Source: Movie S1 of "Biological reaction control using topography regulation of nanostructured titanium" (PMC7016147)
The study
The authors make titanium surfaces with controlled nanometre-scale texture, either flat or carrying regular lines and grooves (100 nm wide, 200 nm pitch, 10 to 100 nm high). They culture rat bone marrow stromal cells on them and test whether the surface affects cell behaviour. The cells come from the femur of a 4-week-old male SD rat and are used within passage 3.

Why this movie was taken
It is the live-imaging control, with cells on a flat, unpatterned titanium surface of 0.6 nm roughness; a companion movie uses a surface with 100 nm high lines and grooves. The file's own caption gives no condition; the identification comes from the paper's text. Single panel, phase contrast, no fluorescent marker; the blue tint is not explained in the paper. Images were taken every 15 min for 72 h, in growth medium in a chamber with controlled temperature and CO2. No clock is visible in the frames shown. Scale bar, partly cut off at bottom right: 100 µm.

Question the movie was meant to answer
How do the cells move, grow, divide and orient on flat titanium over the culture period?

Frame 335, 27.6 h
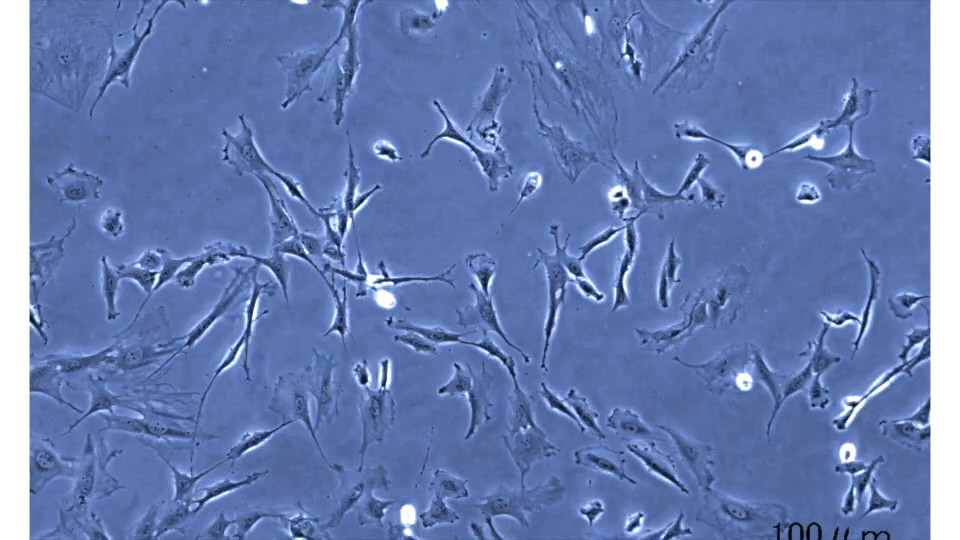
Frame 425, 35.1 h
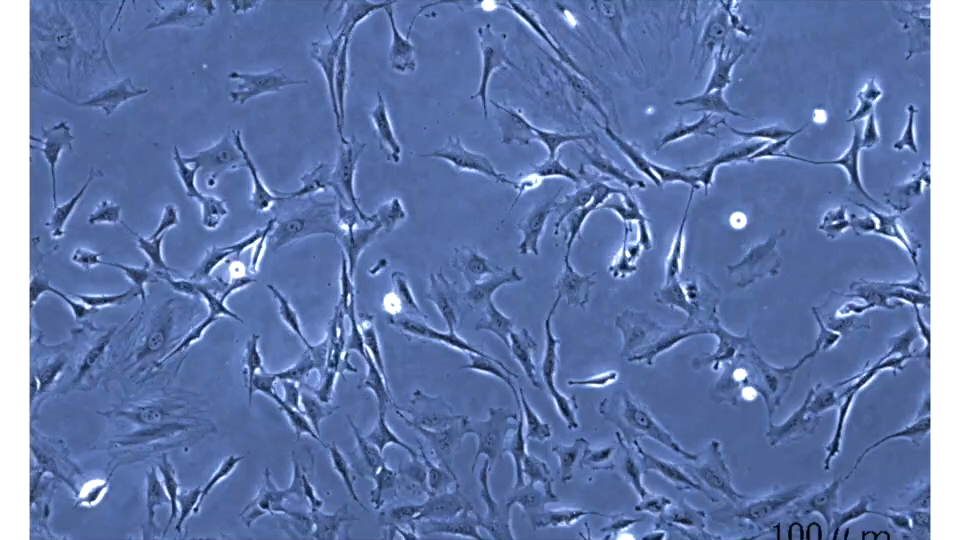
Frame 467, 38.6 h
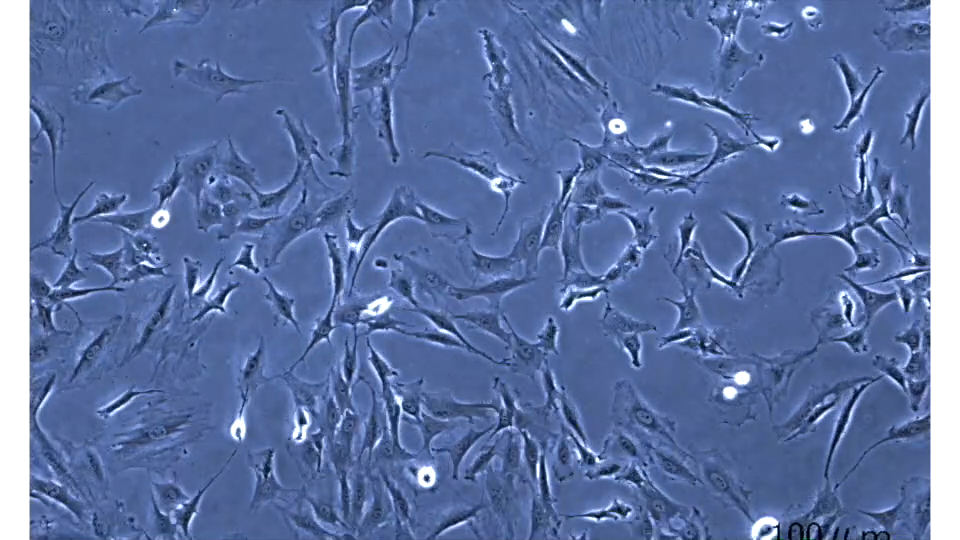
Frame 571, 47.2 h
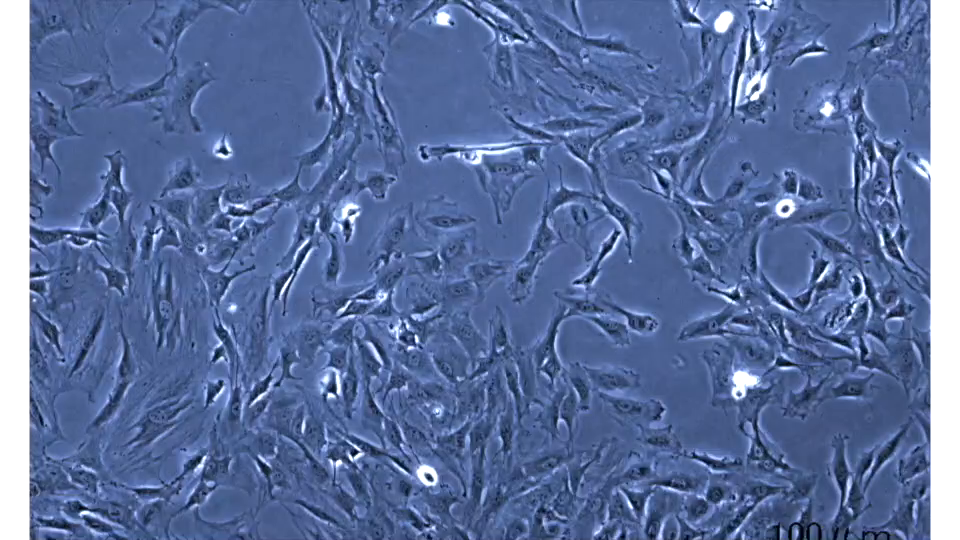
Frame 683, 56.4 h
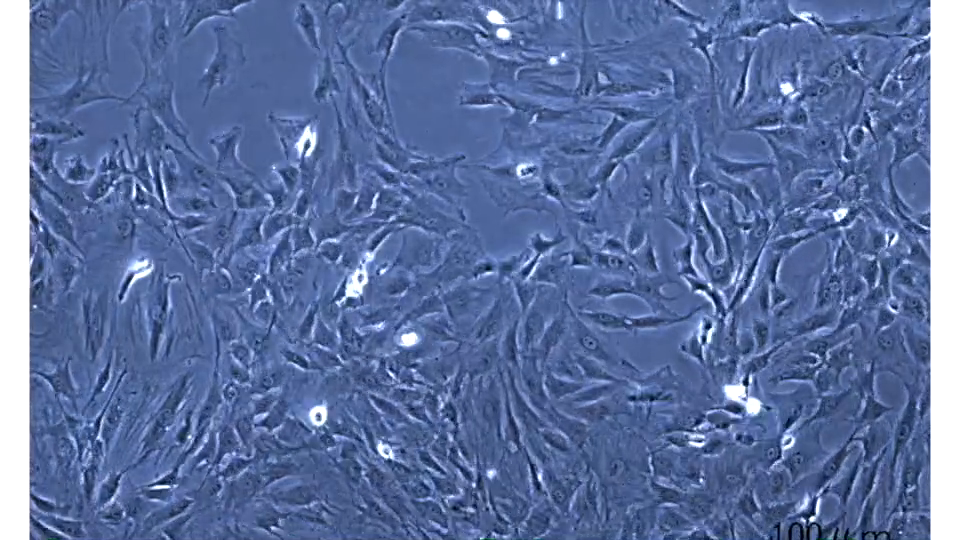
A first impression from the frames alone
A near-vertical column of cells is maintained along almost the same line for about 40 h although its members change. Seen: from about 18.5 h a chain of elongated, near-vertical cells lies left of centre. The same line holds a cord at 20-37 h, a thinner file at 38-45 h and the column separating the two upper gaps at 47-61 h. Individual contacts break and re-form, and the bare metal on both sides stays open. The notes call the contacts temporary and the surface cue-free, but a lasting line with changing members suggests positional memory. Inference: cells may reuse a trail of deposited matrix, follow a linear surface flaw such as a scratch, or inherit orientation from neighbours already there. Established knowledge: fibroblast-like cells deposit fibronectin and respond to adhesive tracks and scratches. If real, it would qualify the assumption that the flat control is locally isotropic.

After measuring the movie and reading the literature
Changing cells keep one line for a day
In one field of bone marrow cells on flat titanium, a vertical file of cells keeps almost the same position for about 24 hours while cells divide, join and leave; at the one wide break in it, a thin cell process stayed on the line for about 4 hours before a cell filled in along it, but whether the process guided that cell is untested.

What is missing comes first: there is one flat field, no marker, no full cell tracking and no neighbour-contact simulation. The cause of the pattern is therefore inference.

On flat titanium a stromal cell should have no surface cue for direction. The first reader saw a vertical file hold one line for 40 h with changing members. The image does not drift. From 18.5 to 42.4 h the file in the upper field stays centred within about x 338-351, and a search over all positions and angles ranks it the most persistent place in the movie. Block shuffling seldom gives so long a run, but that null also removes neighbour continuity. After 42 h a second strand merges and the feature becomes a column two to three times wider; below y 180 the line wanders. I keep 24 h, not 40 h, for one file.

Membership changes by eye: one clear division within the upper file, one rounding and division at its lower part, one cell joining and one leaving. Slow resident cells may still explain much of it.

The breaks are the best evidence on mechanism. A gap count finds two stretches without a cell body in the upper file after it formed. In the first, a thin process with a fixed tip lies on the line for about 4 h, through a rounding at its base, and a cell body then fills along it. In the second, tapered cell ends span the stretch and it closes. Two other breaks, with no visible process, did not regain the vertical file by frame 539. This two-against-two contrast suits guidance by retained processes, but it was chosen after the fact. Against it, the file earlier extended across metal with no process there, and 20 of 119 sampled frames contain a fully empty stretch, so the line is not strictly continuous.

A visible scratch is not supported. A matrix trail is neither shown nor excluded.

The paper reports random growth on the flat surface. Its figure of this field ends at 15 h, and Fig. 5C shows cells joined in a chain on fixed flat titanium, without time. Retraction fibres as shape memory are known, as are long-lived tracks and footprints. What is left is one multicellular example. A decisive test would clear the line completely, including processes, and ask whether cells return to it, with membrane and fibronectin labels on several fields.

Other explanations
1. Deposited trail (fibronectin or membrane tracks). FOR: known, last long, invisible here, and bare metal above the process tip was reoccupied. AGAINST: two breaks without a visible process did not regain the file although cells had lain there. About 0.15 as main cause; not excluded. 
2. Scratch or surface flaw. FOR: weak bright patch at x about 356, y 100-180 before cells arrive. AGAINST: opposite sign at y 180-260, about 15 of 840 columns as strong or stronger, no line in the image; an injected 1-grey-level line scored 1.9 against a 99th percentile of 1.49. The unmodified score at x 356 was 1.19, above the 95th percentile of 1.02, so a nanometre-scale flaw remains possible. About 0.05. 
3. Chance plus crowding: every field has a most persistent place. FOR: other S1 sites reach 45 h, S2 reaches 55 h, and 2% of 18 h shuffles match. About 0.15 as sole explanation. 
4. Global vertical bias: order S 0.25 at the start, axis within 3 degrees of vertical, later about 0.1; may have seeded the file. Contributor only. 
5. Drift or image artefact: excluded for position by; video frames repeat about 3 per real image.

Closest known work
Nearest: PMC7614879 (opened): retraction fibres keep a memory of mother shape and guide daughter re-spreading in MCF10A. Same principle in one cell; left as new is only a multicellular file over a day, 1 example. PMC10431708 (opened): fibroblast membrane tracks stable for days guide cancer cells; differs in cell pair and in being detached from cells. PMC8257581 (opened): long-lived footprints guide MDCK cells on patterns. PMC4931277 (opened): shape memory through mitosis in zebrafish, without retraction fibres. PMC6447157 and PMC10198726: seen only as abstracts in search results.

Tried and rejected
My earlier wording that the line is never vacated was rejected by the gap count in a check. The first bare-substrate detector gave NaN and was replaced. A weak peak at x 356 failed when split by y. The first persistence script failed and was rewritten. Not done: automatic tracking, neighbour-contact simulation. Searches 28, 30 and 34 gave little of use.

